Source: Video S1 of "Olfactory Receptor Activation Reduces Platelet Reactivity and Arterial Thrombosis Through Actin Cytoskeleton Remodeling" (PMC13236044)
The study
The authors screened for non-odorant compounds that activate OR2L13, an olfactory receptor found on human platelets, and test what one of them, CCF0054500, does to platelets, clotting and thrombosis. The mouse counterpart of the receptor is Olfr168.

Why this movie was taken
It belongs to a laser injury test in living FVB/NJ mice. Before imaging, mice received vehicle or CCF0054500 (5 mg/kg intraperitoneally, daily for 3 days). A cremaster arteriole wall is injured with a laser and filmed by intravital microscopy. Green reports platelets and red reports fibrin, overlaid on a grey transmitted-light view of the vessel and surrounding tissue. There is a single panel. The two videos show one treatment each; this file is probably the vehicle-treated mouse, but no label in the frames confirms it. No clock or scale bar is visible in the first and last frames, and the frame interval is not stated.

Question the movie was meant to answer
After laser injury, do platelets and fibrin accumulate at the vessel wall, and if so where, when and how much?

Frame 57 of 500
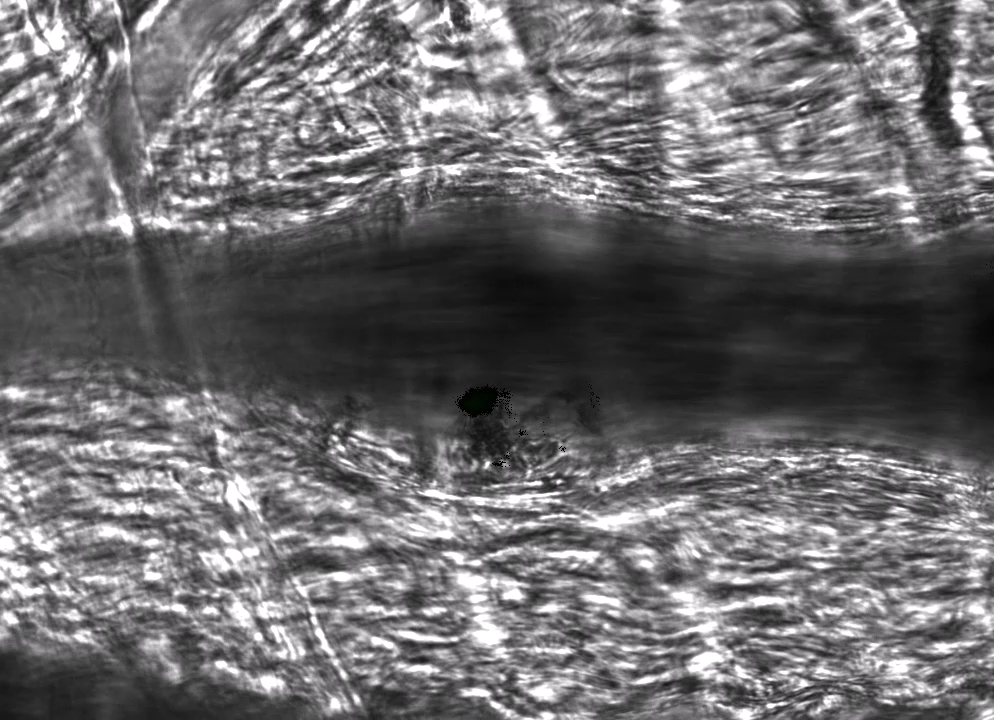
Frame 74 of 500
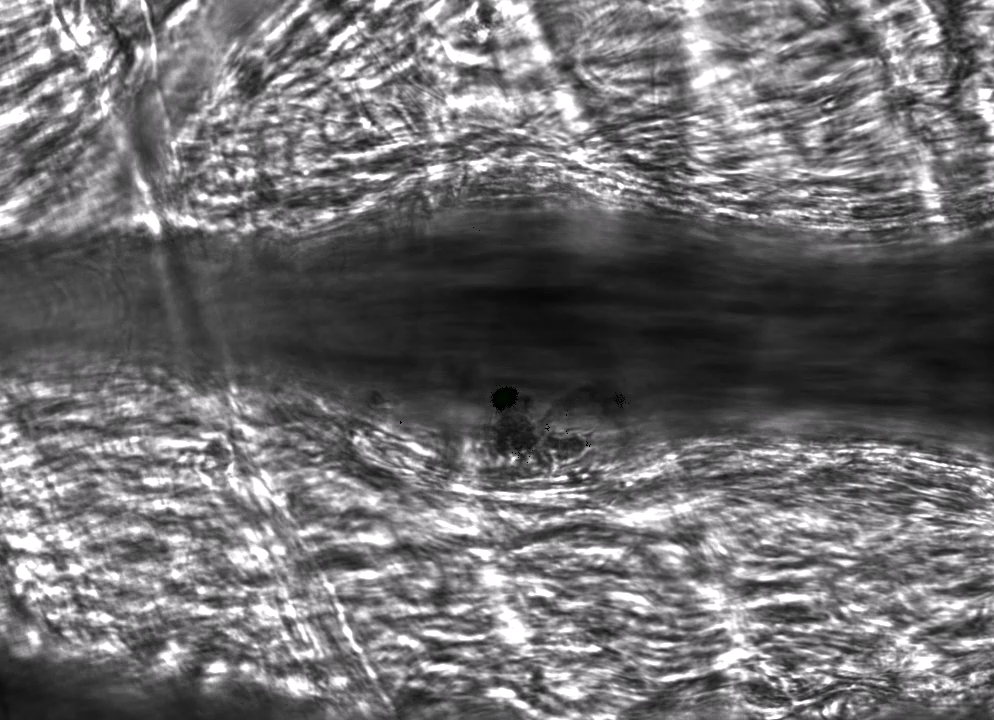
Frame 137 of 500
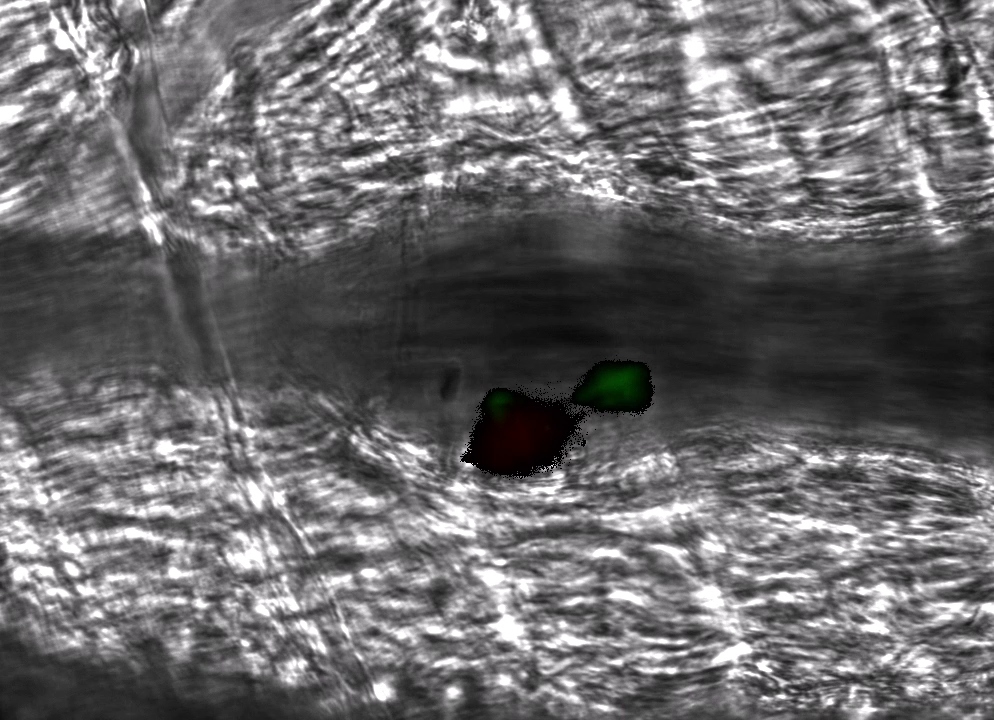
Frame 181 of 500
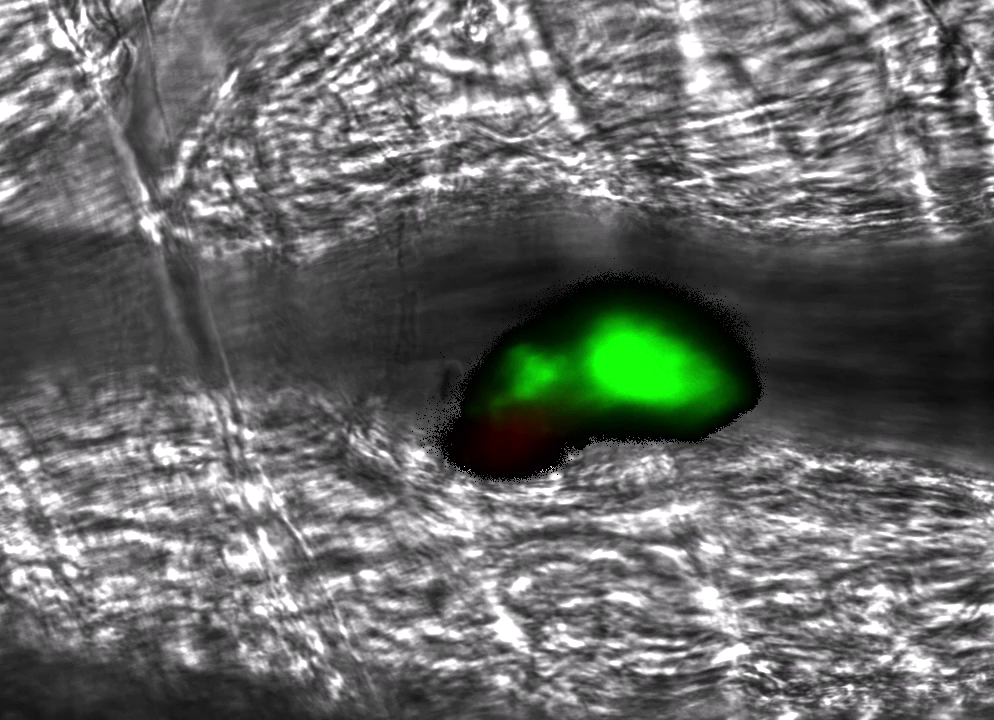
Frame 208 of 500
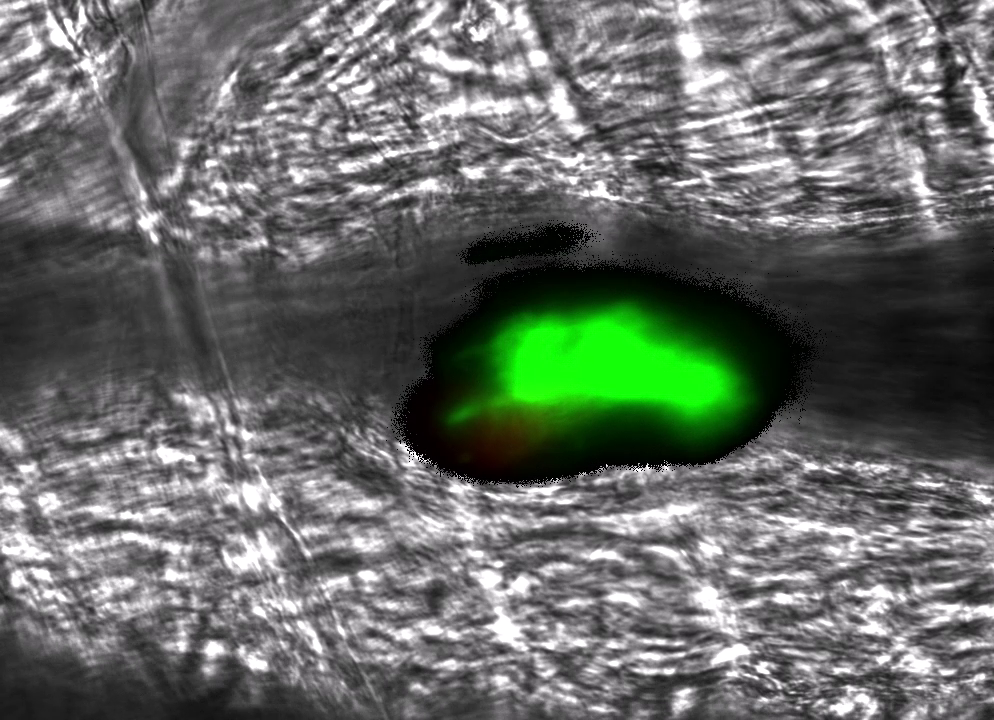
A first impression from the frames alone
The platelet cluster touching the early fibrin stays nearly dormant while a separate downstream cluster starts the main thrombus. Seen: fibrin marker grows at the wound base from about frame 85. The first platelet cluster sits directly on it yet stays small and dim to about frame 157. A later cluster, separated from the fibrin by a gap, brightens from frame 129 and dominates by frames 143-172. Known: thrombin at the fibrin site is a strong platelet agonist, so the nearest platelets would be expected to grow first. Inference: growth may be set by local flow (sheltered pocket, deceleration), by agonist carried downstream, or by a more adhesive surface such as exposed matrix or VWF, and not by closeness to fibrin. The first cluster may also be too exposed to shear to hold arrivals.

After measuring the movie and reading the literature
Main clot starts beside, not on, early fibrin
In one laser-injured mouse arteriole, a tiny platelet spot next to the first fibrin only about doubled and then stalled, while a site about 100 pixels downstream, where platelets had been catching briefly, grew more than a hundredfold and became the main clot; why is untested.

The tests that would settle the cause, flow velocity, thrombin, VWF or matrix labels, 3D imaging and replicate vehicle injuries, cannot be run on these files. What follows is one vehicle-like injury, with partial support from one drug-treated injury.

After the laser hit, a small platelet spot (C1) caught on the lumen-facing tip of the wounded wall by frame 42, before any fibrin signal. Fibrin appeared at the wound base below it at about frame 84 and its edge reached C1 at about frames 106-115. C1 then doubled, between frames 108 and 116, and stalled until about frame 156.

A second site (C2), roughly 100 pixels downstream across a gap, behaved differently. Platelet signal came and went there at frames 64, 76-82, 88-92 and 104, then held from frame 114. From frame 118 to 150 its summed signal rose from 2.9 to 448 thousand, against 7.8 to 18.6 thousand at C1. It passed C1 well before saturation; drift and repeated frames were excluded. The first reader's observation is confirmed, with corrections: C1 predates the fibrin, C2 is an old site of short-lived capture, C1 does respond once, and after frame 156 the region beside it fills with a new lobe merging with C2.

C2 sits at the downstream end of a thin arch visible in transmitted light, perhaps lifted wall. Flow seems to run left to right. Brief captures followed by stable downstream growth fit published shear-deceleration behaviour and slow zones near arteriolar thrombi. Speaking against a purely local account, C2 became stable in the same 4 seconds in which C1 doubled, about 15 seconds after fibrin appeared. Thrombin or ADP carried downstream is thus a serious rival, and dim fibrin under C2 is not excluded. C1 may be just a few platelets.

In the drug-treated film, spots in the pit stayed dim (peak 19-34) while the downstream shoulder held 92-161, and the shoulder was bright about 45 seconds before fibrin was measurable. But there was no gap, no race from an equal start, and the mass shed.

No analysis of position was found in the paper's text or supplements, and Figure 4A skips the interval from 30 to 90 seconds. Separability of fibrin and platelets in this model is already known. Only the two-site timing is left as new. Useful next step: first-fibrin to fastest-platelet-growth distance across the 31 vehicle injuries, unsaturated.

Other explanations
1) Thrombin or ADP carried downstream from the wound triggers the lasting growth (about 0.35). For: C2 holds at frame 114, about 15 s after red appears (frame 84), in the same 4 s in which C1 doubles. Against: transient capture at C2 precedes red, and in S2 platelets lead measurable fibrin by about 45 s; but thrombin may act before fibrin shows. It may combine with the main account.
2) Hidden fibrin under C2, out of focus or below the red floor (about 0.1). For: widefield camera, floor 786. Against: red at C2 only a fixed share of green. Not excluded.
3) C1 is only one or a few platelets or stained debris, so 'dormant cluster' overstates it (about 0.5, compatible with all the above). At roughly 0.09-0.1 um/px, estimated by eye from the Figure 4A scale bar assuming an uncropped view, 300-500 px is about 3-5 um2.
4) Saturation or display artefact (under 0.05): C2 overtakes unsaturated.
5) Chance choice of site (not excluded; 1 vehicle injury).

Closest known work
Nearest opened: PMC6899896, same laser cremaster model. It states that fibrin accumulates without appreciable platelet accumulation in Par4-/- mice, that platelets are not a prerequisite for fibrin, and that hirudin did not change maximal platelet thrombus size. Same: platelets and fibrin are separable. Differs: whole-thrombus totals.
PMC6763557 (opened): review of Nesbitt 2009, transient tethering then stable aggregates in the deceleration zone past a narrowing. Same: capture pattern and downstream growth. Differs: no adjacent fibrin comparison.
PMC3788741 (opened): stagnation zones upstream and downstream of an arteriolar thrombus; no fibrin.
PMC2861630 (opened): factor Xa, thrombin and fibrin distribution in FeCl3 venous thrombi; different vessel and injury.
PMC7062866 (opened): no matching passage. PMC1766379: unavailable, unchecked. Ivanciu 2014: recalled only, not returned by a check.
Left as new: only the side-by-side timing of two sites in one wound (n=1).

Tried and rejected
Saturation, drift after frame 70 and duplicate frames as causes: rejected. C2 as new at frame 129: rejected. C1 on fibrin from the start: rejected. C1 as wholly unresponsive: rejected, it doubles at frames 108-116. Fibrin under C2: not detected, not excluded. S2 fibrin onset at frame 150, from a coarse threshold: corrected to 132-138. Checks failed and were redone as 9 and 30. Not runnable here: flow measurement, thrombin or VWF label, 3D focus, replicate vehicle injuries.

